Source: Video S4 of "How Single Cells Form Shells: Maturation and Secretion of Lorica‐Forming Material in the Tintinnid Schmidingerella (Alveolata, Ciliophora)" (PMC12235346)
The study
The authors use light microscopy of living cells and electron microscopy of fixed ones to examine how a marine planktonic ciliate makes, stores and secretes the material of its shell (lorica). At each division the rear daughter (opisthe) keeps the parental lorica, while the front daughter (proter) must build a new one from granules of lorica-forming material made before division.

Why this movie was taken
It is part of the live observations of dividing and just-divided cells. It shows three proters from a monoclonal culture (strain SPMC 176, Northeast Pacific), unstained, under a compound microscope with interference contrast optics. There is no fluorescent marker; contrast comes from differences in refraction, and lorica-forming granules look highly refractile. The film opens with a title card; the three cells are probably shown one after another, but the layout is not stated. Frame interval, playback speed and scale are not given in the caption.

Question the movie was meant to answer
How do the two daughters separate, and when, where and how does the proter release its lorica-forming material?

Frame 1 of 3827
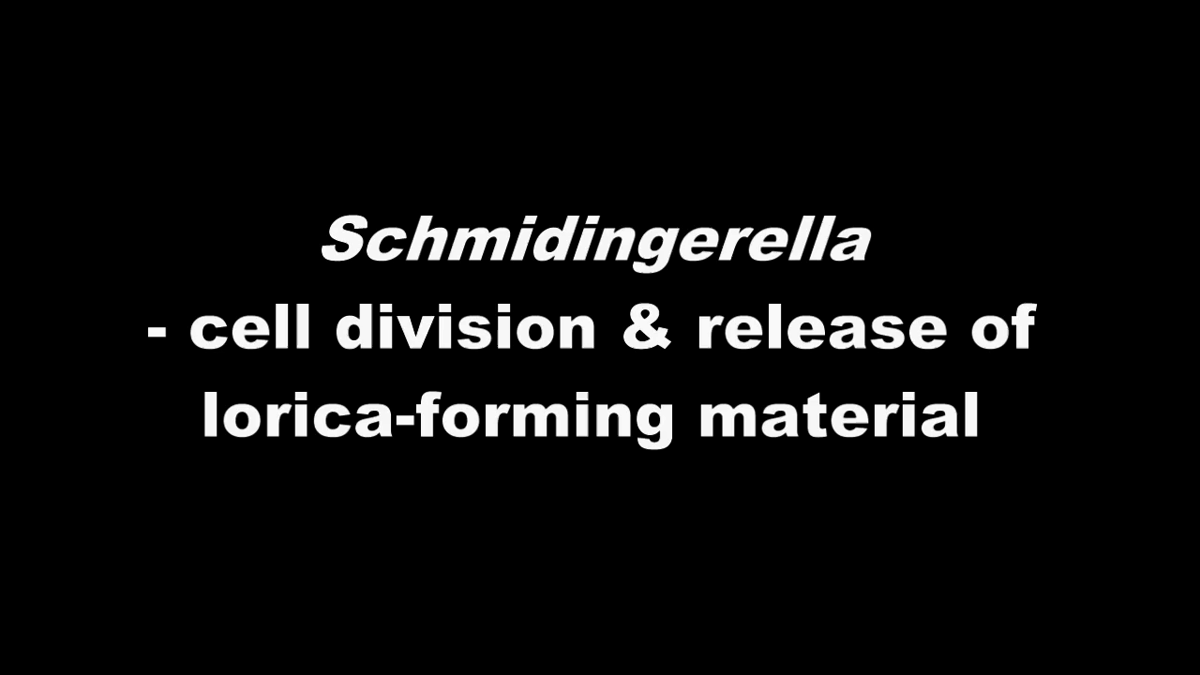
Schmidingerella is a planktonic ciliate that lives attached inside a lorica, a vase-like shell it secretes. At its front end a ring of membranelles, made of tightly packed cilia, drives swimming and draws in food; in tintinnids generally, a contractile stalk anchors the rear of the cell to the shell. Division sets an unequal inheritance: the opisthe keeps the parental lorica, while the proter leaves without one and must build anew. The proter can do this quickly only because the lorica-forming material was made and packed into granules before division. Its release is presumably a regulated exocytosis, in which granules fuse with the plasma membrane and their contents swell or spread outside before being shaped and hardening, perhaps with help from the cilia.

The living, unstained cells should reveal this through refraction, since dense granules stand out from the cytoplasm and should lose that contrast as they empty. The questions are how the daughters part, and whether secretion begins before or after separation, from which part of the proter, and all at once or gradually.

No cell is visible yet: the opening frame is a title card naming cell division and release of lorica-forming material, so the starting state of the proters, including their granule load, remains unknown.

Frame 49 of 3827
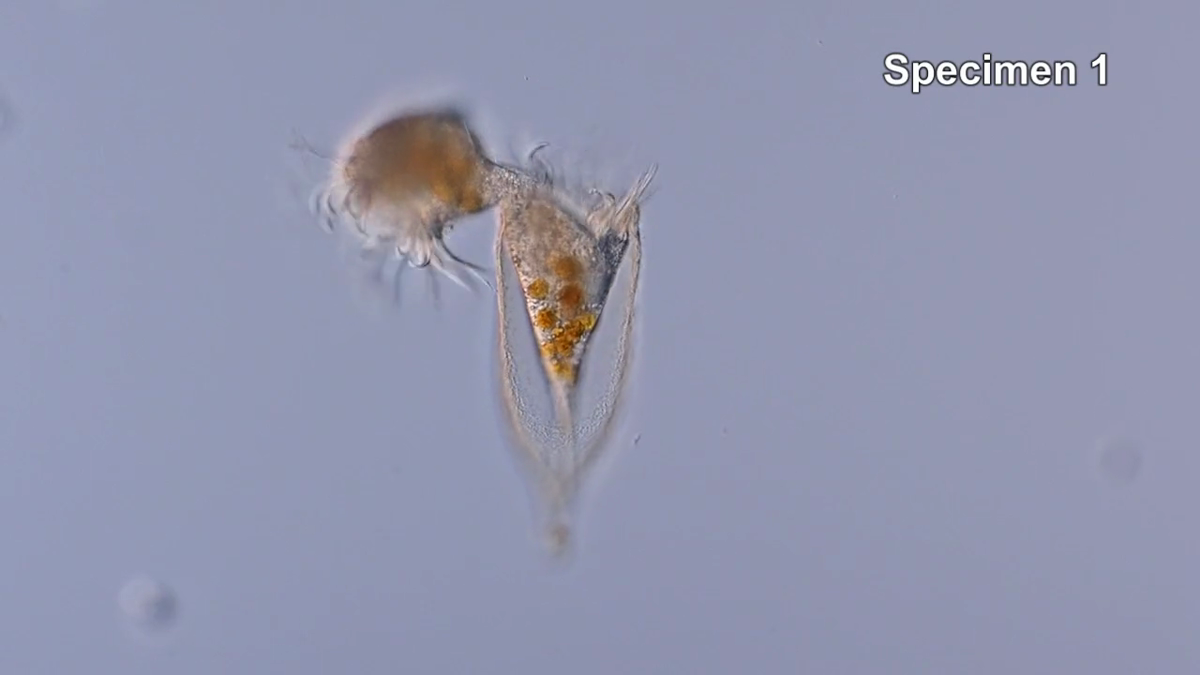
The first cell is late in cytokinesis, with the daughters already built as two working cells but not yet cut apart. The proter hangs outside the parental lorica, joined at one side to the front of the opisthe through a short, granular bridge of cytoplasm. In stained very late dividers of this genus the last connection is likewise a single dorsal bond of cytoplasm [PMC11853588]. Each daughter carries its own crown of membranelles, so the opisthe's new feeding and swimming apparatus was assembled before separation. The opisthe also keeps the stalk, which runs from its tapered rear to the base of the shell. That anchorage probably gives the pair something to pull against if the proter's cilia help stretch the bridge, alongside constriction by the cell cortex.

The pigmented bodies packed in the opisthe's rear are probably food vacuoles with algal remains, rather than lorica-forming granules. No released material is evident around the proter, but it lies out of focus, so its granule load and any early secretion cannot be judged yet.

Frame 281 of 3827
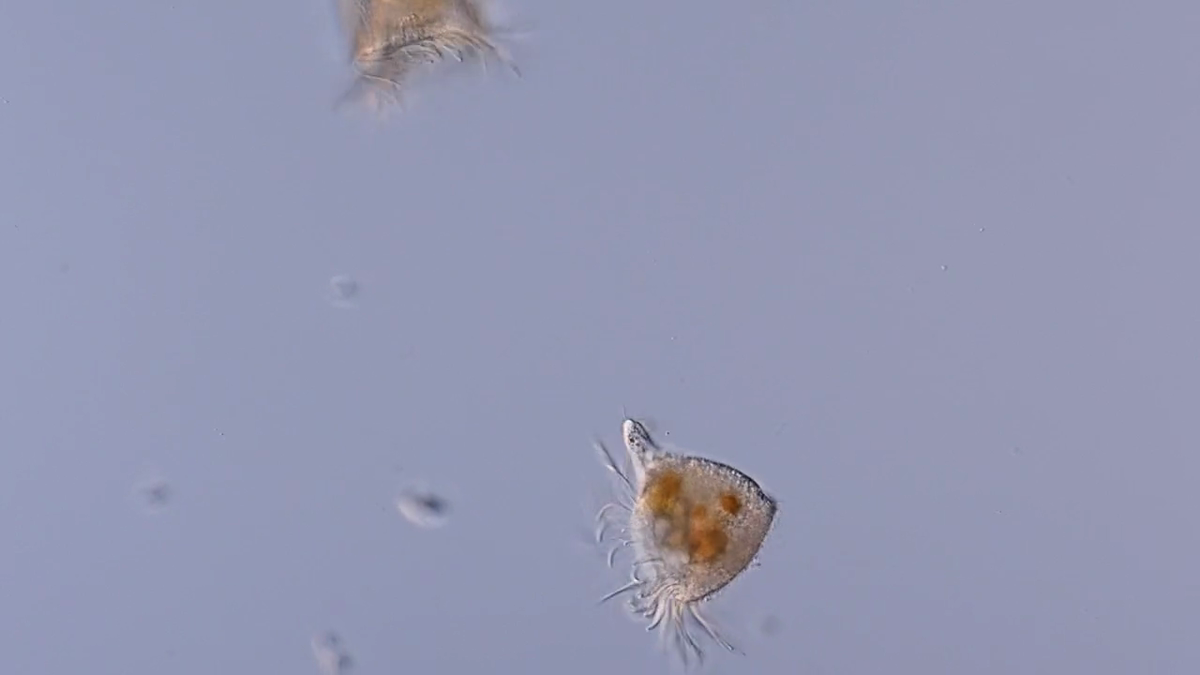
The daughters complete cytokinesis: the proter is now free, while the opisthe moves off in the parental lorica. They first swung around each other, still joined, so the two crowns probably twisted and pulled on the bridge. It then drew out into a fine tail that still pointed at the opisthe at about frame 267. By about frame 274 the tail had shortened and hooked over at its tip, and it now forms a short, blunt stub holding a few dark granules. Such quick recoil fits release of tension at a break between those two moments, although the far end of the strand was out of focus and the relative roles of ciliary pull and cortical constriction stay open.

The stub sits beside the crown, and a pointed corner projects on the other side of the body. That corner may be the proter's projecting ventral side, which overhangs the opisthe before fission [PMC11853588].

Now in focus, the margin between stub and corner is finely beaded and refractile, possibly with lorica-forming granules at the cortex. No obvious coat surrounds it, so bulk secretion has not visibly begun at separation; slight early release remains possible.

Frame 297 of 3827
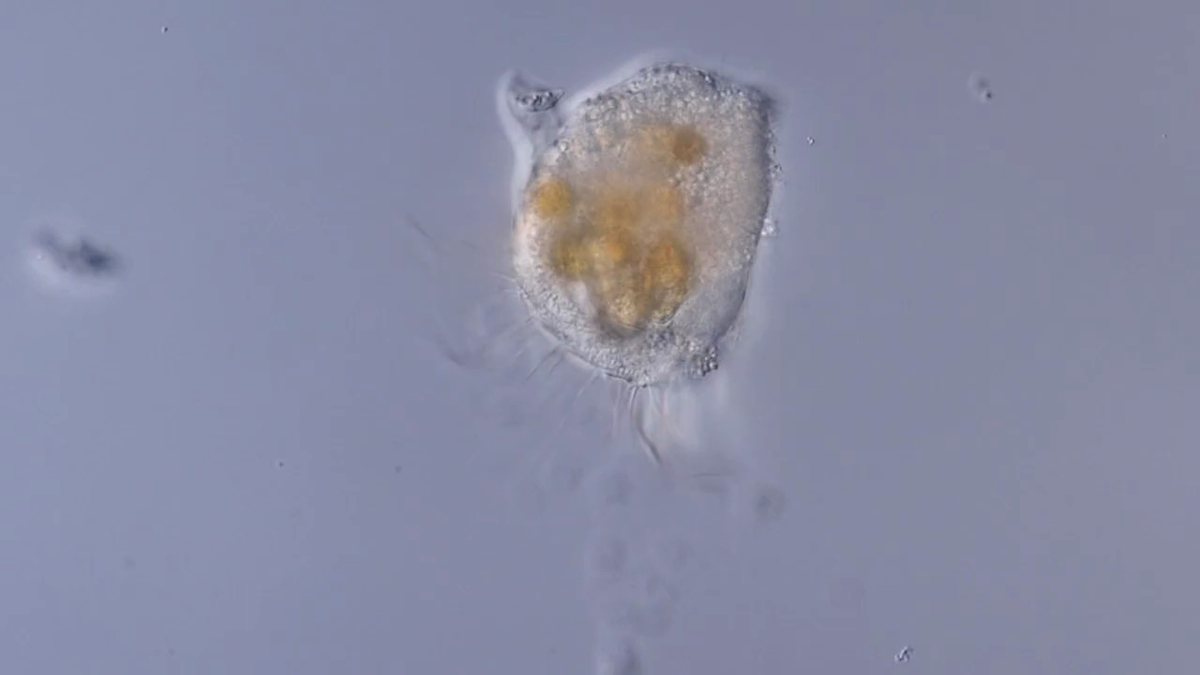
The film cuts here to a much closer view of a proter, probably the same one: no new specimen is announced, and the stub beside the crown, the corner on the other side and a round food vacuole near that corner all match. Its larger size is therefore magnification, not growth, and the cut hides an unknown time. This proter is separate, has no lorica, and is beating its membranelles. Granules are gathered in the tip of the stub, which supports reading it as the remnant of the division bridge.

Fine refractile granules now crowd the cortex over much of the body, which fits a large stock of lorica-forming material still inside, while the pigmented food vacuoles sit deeper. A few beads project beyond the flank, and a cluster bulges near the crown. These may be the first granules being released, but adhering particles or surface bulges would look similar. No continuous coat is evident, so most secretion probably still lies ahead.

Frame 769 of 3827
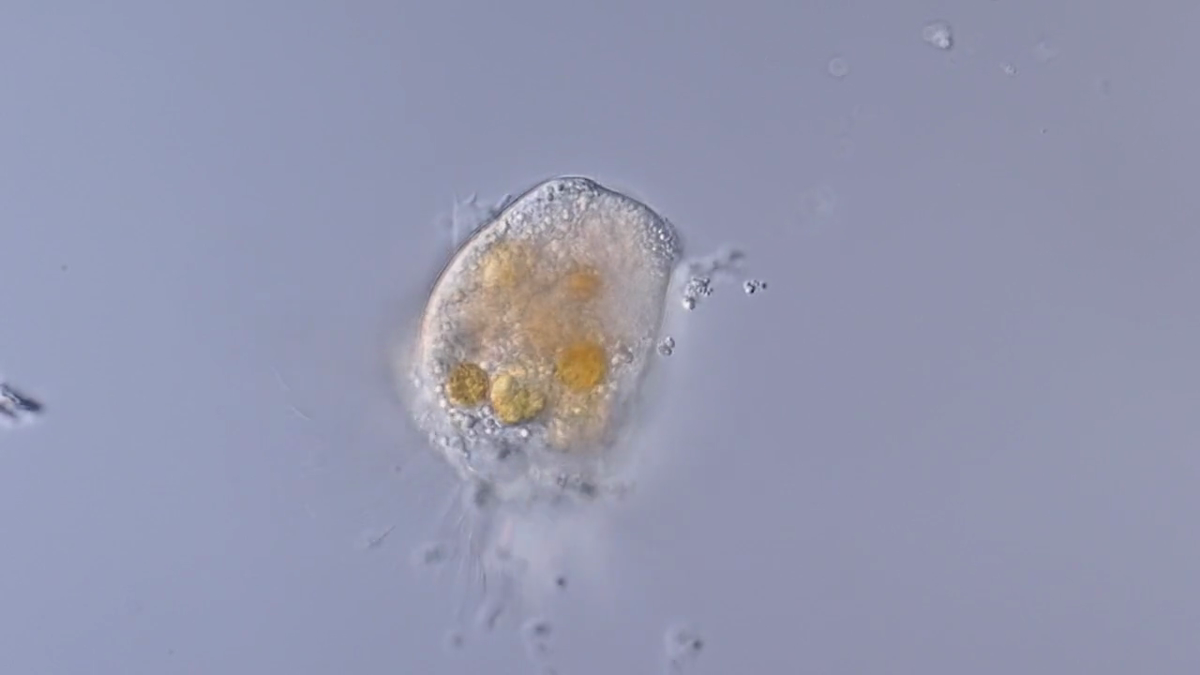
The proter is now probably releasing lorica-forming material, in small batches rather than one burst. Refractile beads repeatedly gather at the pointed corner on the side away from the stub, singly and in grape-like clusters. Some drift off from there in a loose trail and others take their place against the same corner, which makes it the likeliest exit and strengthens my reading of the earlier projecting beads as early release. In stained dividers the material collects beneath the lateral ciliary field of the proter's ventral side [PMC11853588], so the corner may be that region. Shed surface debris remains possible, as no bead is caught crossing the membrane, and fades hide some time.

The beads stay round and refractile once outside, so my first expectation that granules lose contrast as they empty does not hold for this material. It seems to leave as cohesive globules that stick together, perhaps fusing into a wall only later. Those drifting off may be lost to the shell.

The rear cortex remains packed with granules and no coat surrounds the cell, so most of the stock is probably still inside. The stub is no longer clear, but focus has shifted, so its resorption cannot be claimed.

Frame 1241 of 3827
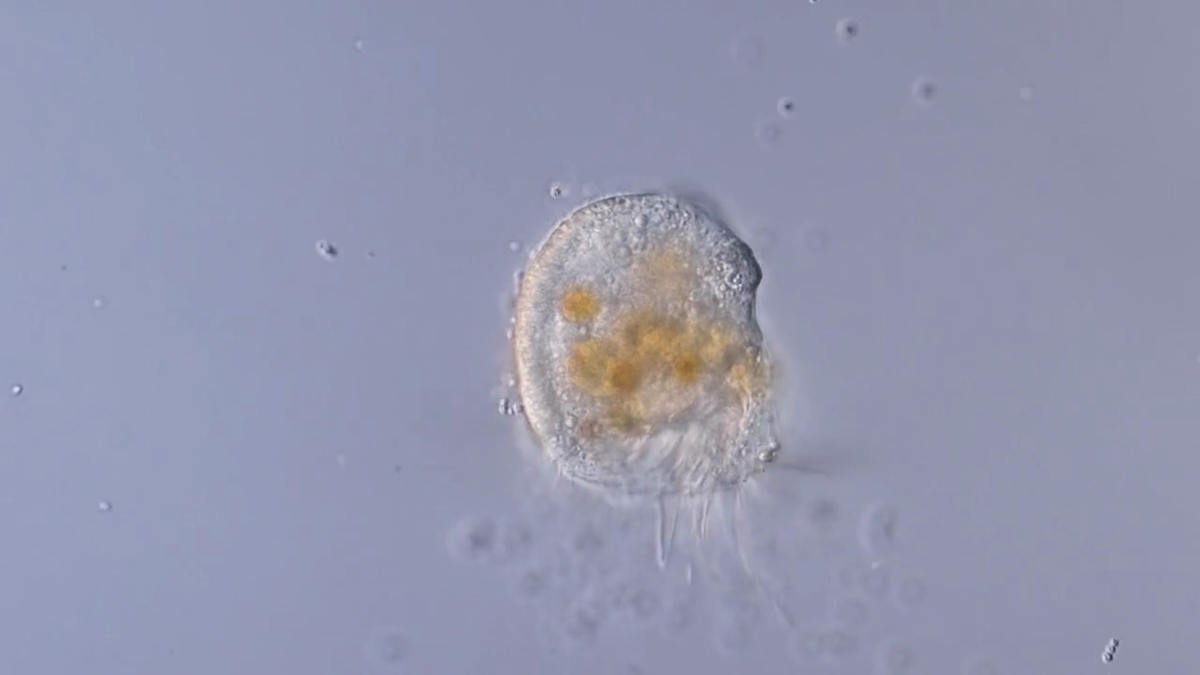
The proter keeps losing beads, and the number seen outside has grown from a few clusters to dozens of single globules, pairs and short chains scattered around the cell. Part of that rise falls across three breaks in the film, so the rate cannot be judged. The beads come into sharp focus when the cell blurs, so many have probably settled on the glass while membranelle currents spread others. This supports prolonged release of lorica-forming material, though some beads could have been shed earlier and only now come into focus.

Clusters still hang at the pointed corner at first, which fits the exit suggested before. As the proter turns, beads lie along other visible margins too, so release elsewhere is not excluded. Round refractile globules inside the cytoplasm resemble the free beads in size, which strengthens an internal origin, but exocytosis itself is still unseen.

The free beads stay discrete here, so the material neither dissolves nor spreads into a film by itself. Wall building may need it held against the cell surface, and confinement on the slide perhaps prevents that. Granules still crowd the cortex and no lorica has formed.

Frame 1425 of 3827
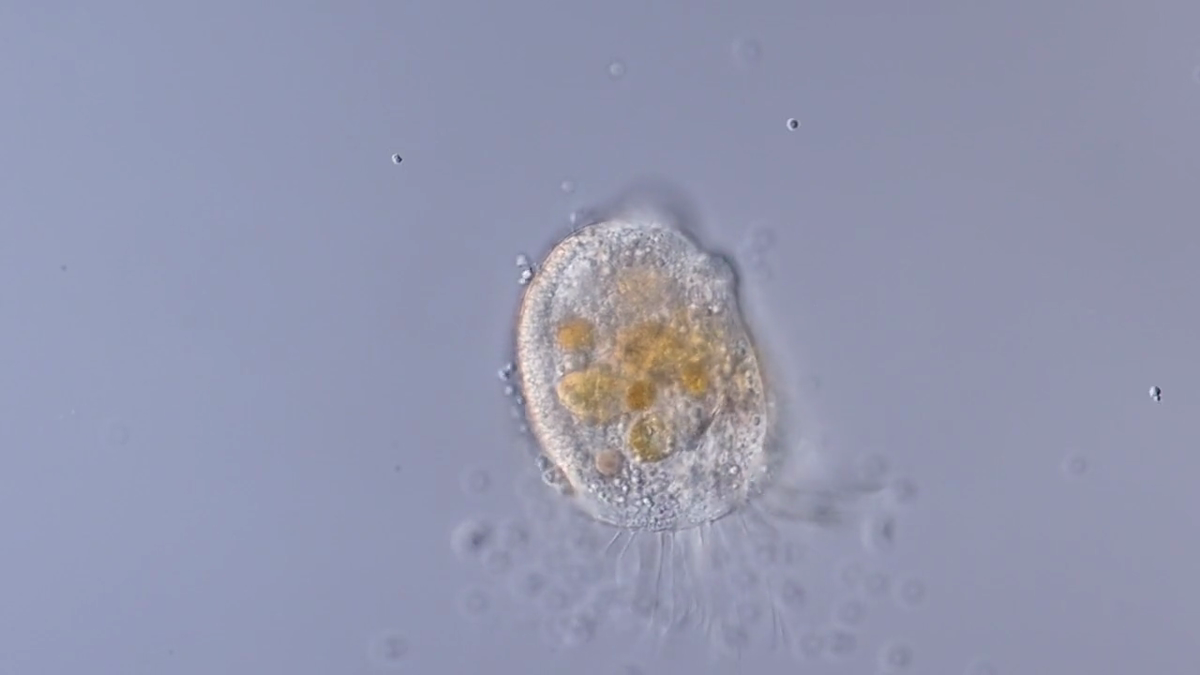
The proter has slowed or paused its visible release while keeping a large internal stock. The beads in front of the crown keep nearly the same pattern throughout, blurring only as focus moves, so they are probably stuck to the glass; my last note gave the currents too much credit for spreading this group. Their staying put beside beating membranelles suggests the material is adhesive, a useful property for building a wall. Other beads still drift past, and small clusters cling to the flank, but none is seen leaving the cell.

A regular row of fine granules lines that flank's cortex, while larger round globules crowd the cytoplasm, especially behind the crown. The row could be granules docked for secretion, though mitochondria or other cortical organelles could look similar. The globules may be a deeper reserve.

The body looks more oval and its rear more pointed, from tilting or a real extension. No wall has formed.

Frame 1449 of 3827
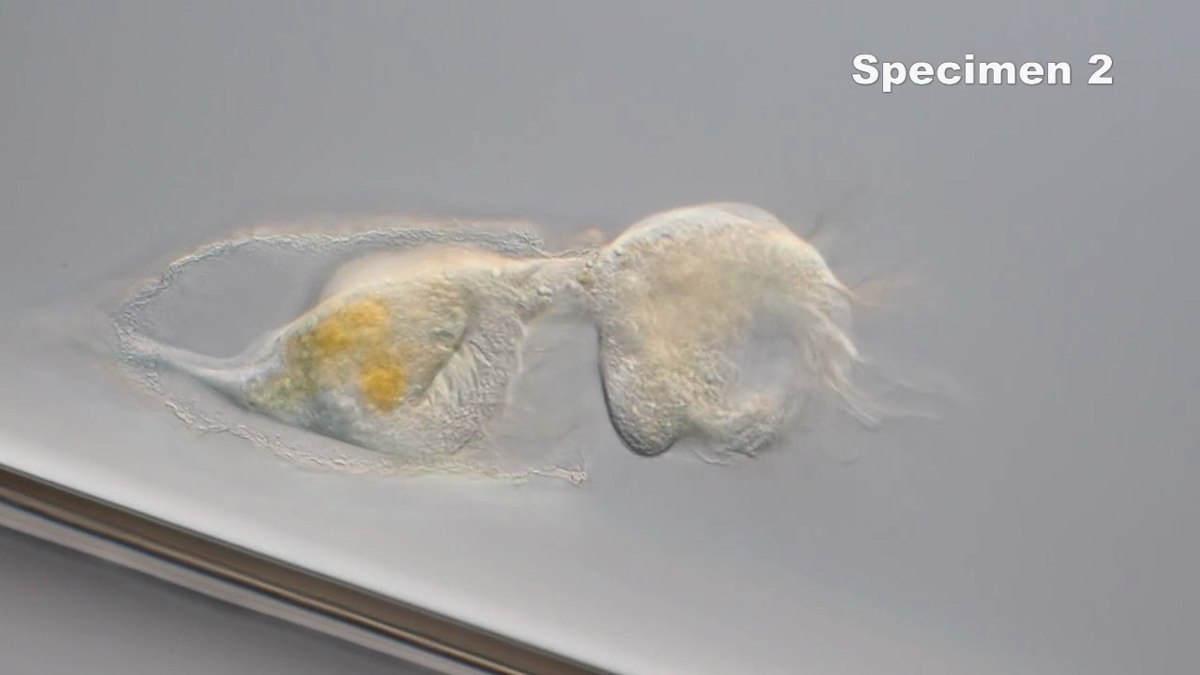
The system is back at an earlier stage: a second pair, labelled specimen 2, is late in cytokinesis, both crowns already beating, with no released beads visible around the proter.

The bridge runs from beside the opisthe's crown to the proter's flank, leaving a rounded lobe of the proter free behind it. The daughters therefore join off-axis, as in the enantiotropic division known from tintinnids, where the axes shift, a dorsal bond is the last connection, and the proter's ventral side projects over the opisthe's new crown [PMC11853588]. The free lobe may be that ventral side. The bridge is still broad and granular and does not measurably thin here.

The opisthe holds the visible pigmented food vacuoles and the stalk anchored to the lorica's base. The proter is pale and finely granular, which fits stored lorica-forming material, though individual granules are unclear. The parental wall's rough, grainy texture suggests assembly from many small units.

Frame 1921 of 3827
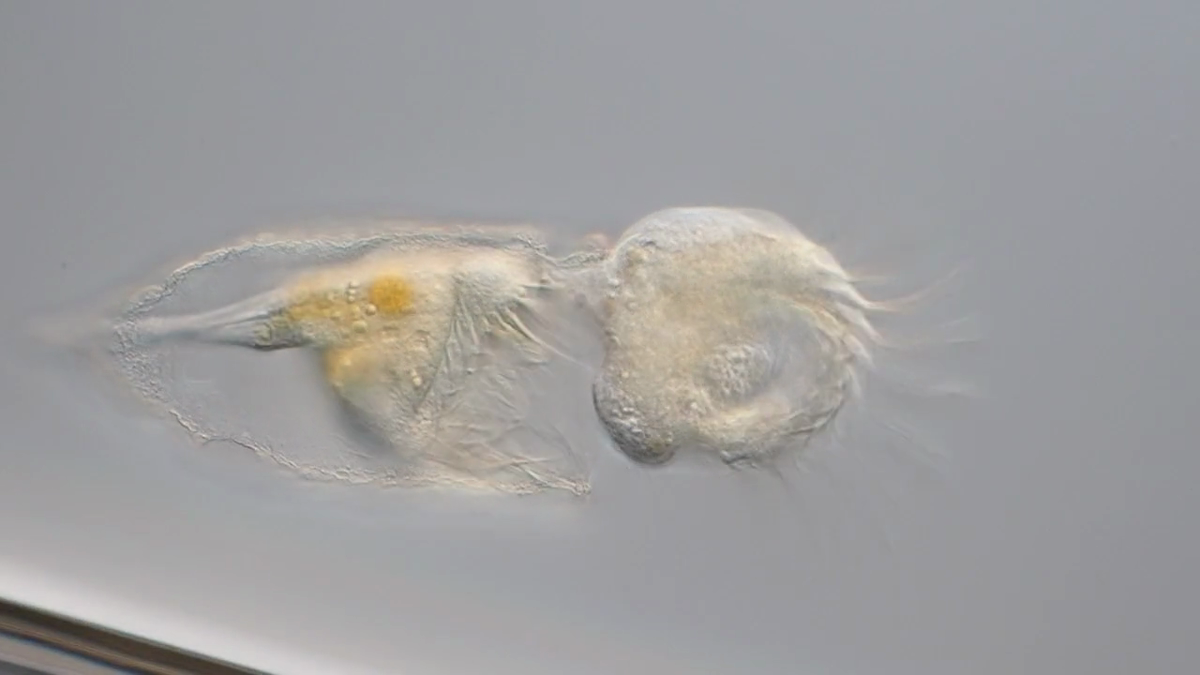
The daughters are thinning their bridge, and the proter already has a full cortical stock before it is free. The broad, granular bridge narrows to a slender neck beside the opisthe's crown, while its base on the proter stays a broad granular cone. A break at that neck would leave most of the bridge with the proter. By the end focus has left the link, which looks faint and blurred, so I cannot tell whether the cells have parted; the proter has not moved away from the lorica mouth.

Late in the interval the opisthe turns and changes shape: its stalk is now long and straight, its food vacuoles have shifted, and its membranelles fan across the shell opening. The turn could twist or pull the bridge while the stalk holds against the base, though cortical constriction may do most of the work.

Granules unclear in my last note now resolve as a dense, fairly even layer of refractile beads over much of the proter, which fits lorica-forming material stored near the membrane. In stained very late dividers the material averages only 6.7% of the cell's volume and forms one large cluster [PMC11853588], so not every bead need belong to it. No free beads surround the proter, so any major release probably follows separation.

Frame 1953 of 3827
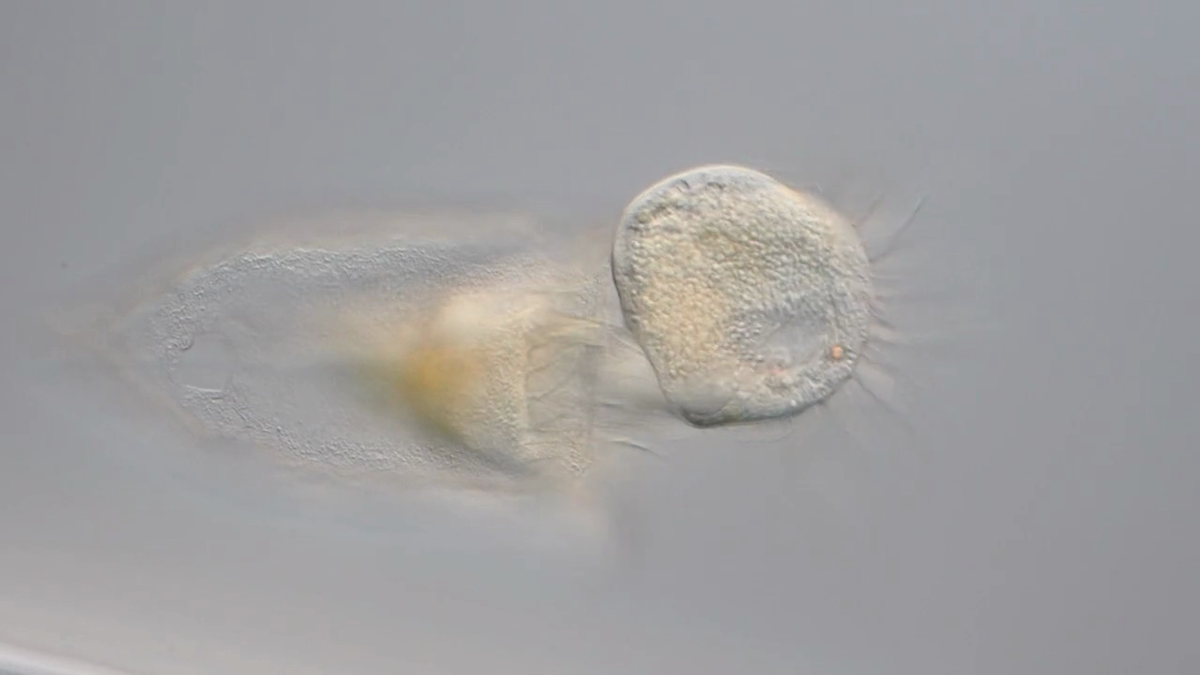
The daughters are still joined at first: the link that looked faint was out of focus, and it resolves as a short granular cone, broad at the proter and narrowest beside the opisthe's crown. This is the neck where the bridge would be expected to part, leaving a stub on the proter like the one on the first cell.

The film then fades out and back in, and the pair has changed orientation in the hidden time. The opisthe's crown now faces more directly out of the lorica, and the proter shows a rounder outline without its earlier lobe. Since the turn itself is not seen, the new outline probably reflects viewing angle and is no evidence of a change in cell shape. A pale, blurred band still lies between the cells; it could be the bridge or membranelles, so separation remains unproven.

Refractile granules pave the proter's visible surface and crowd the cone's base, with a cluster of coarser beads near the oral area. No free beads surround the cell, so the stock still appears to be retained.

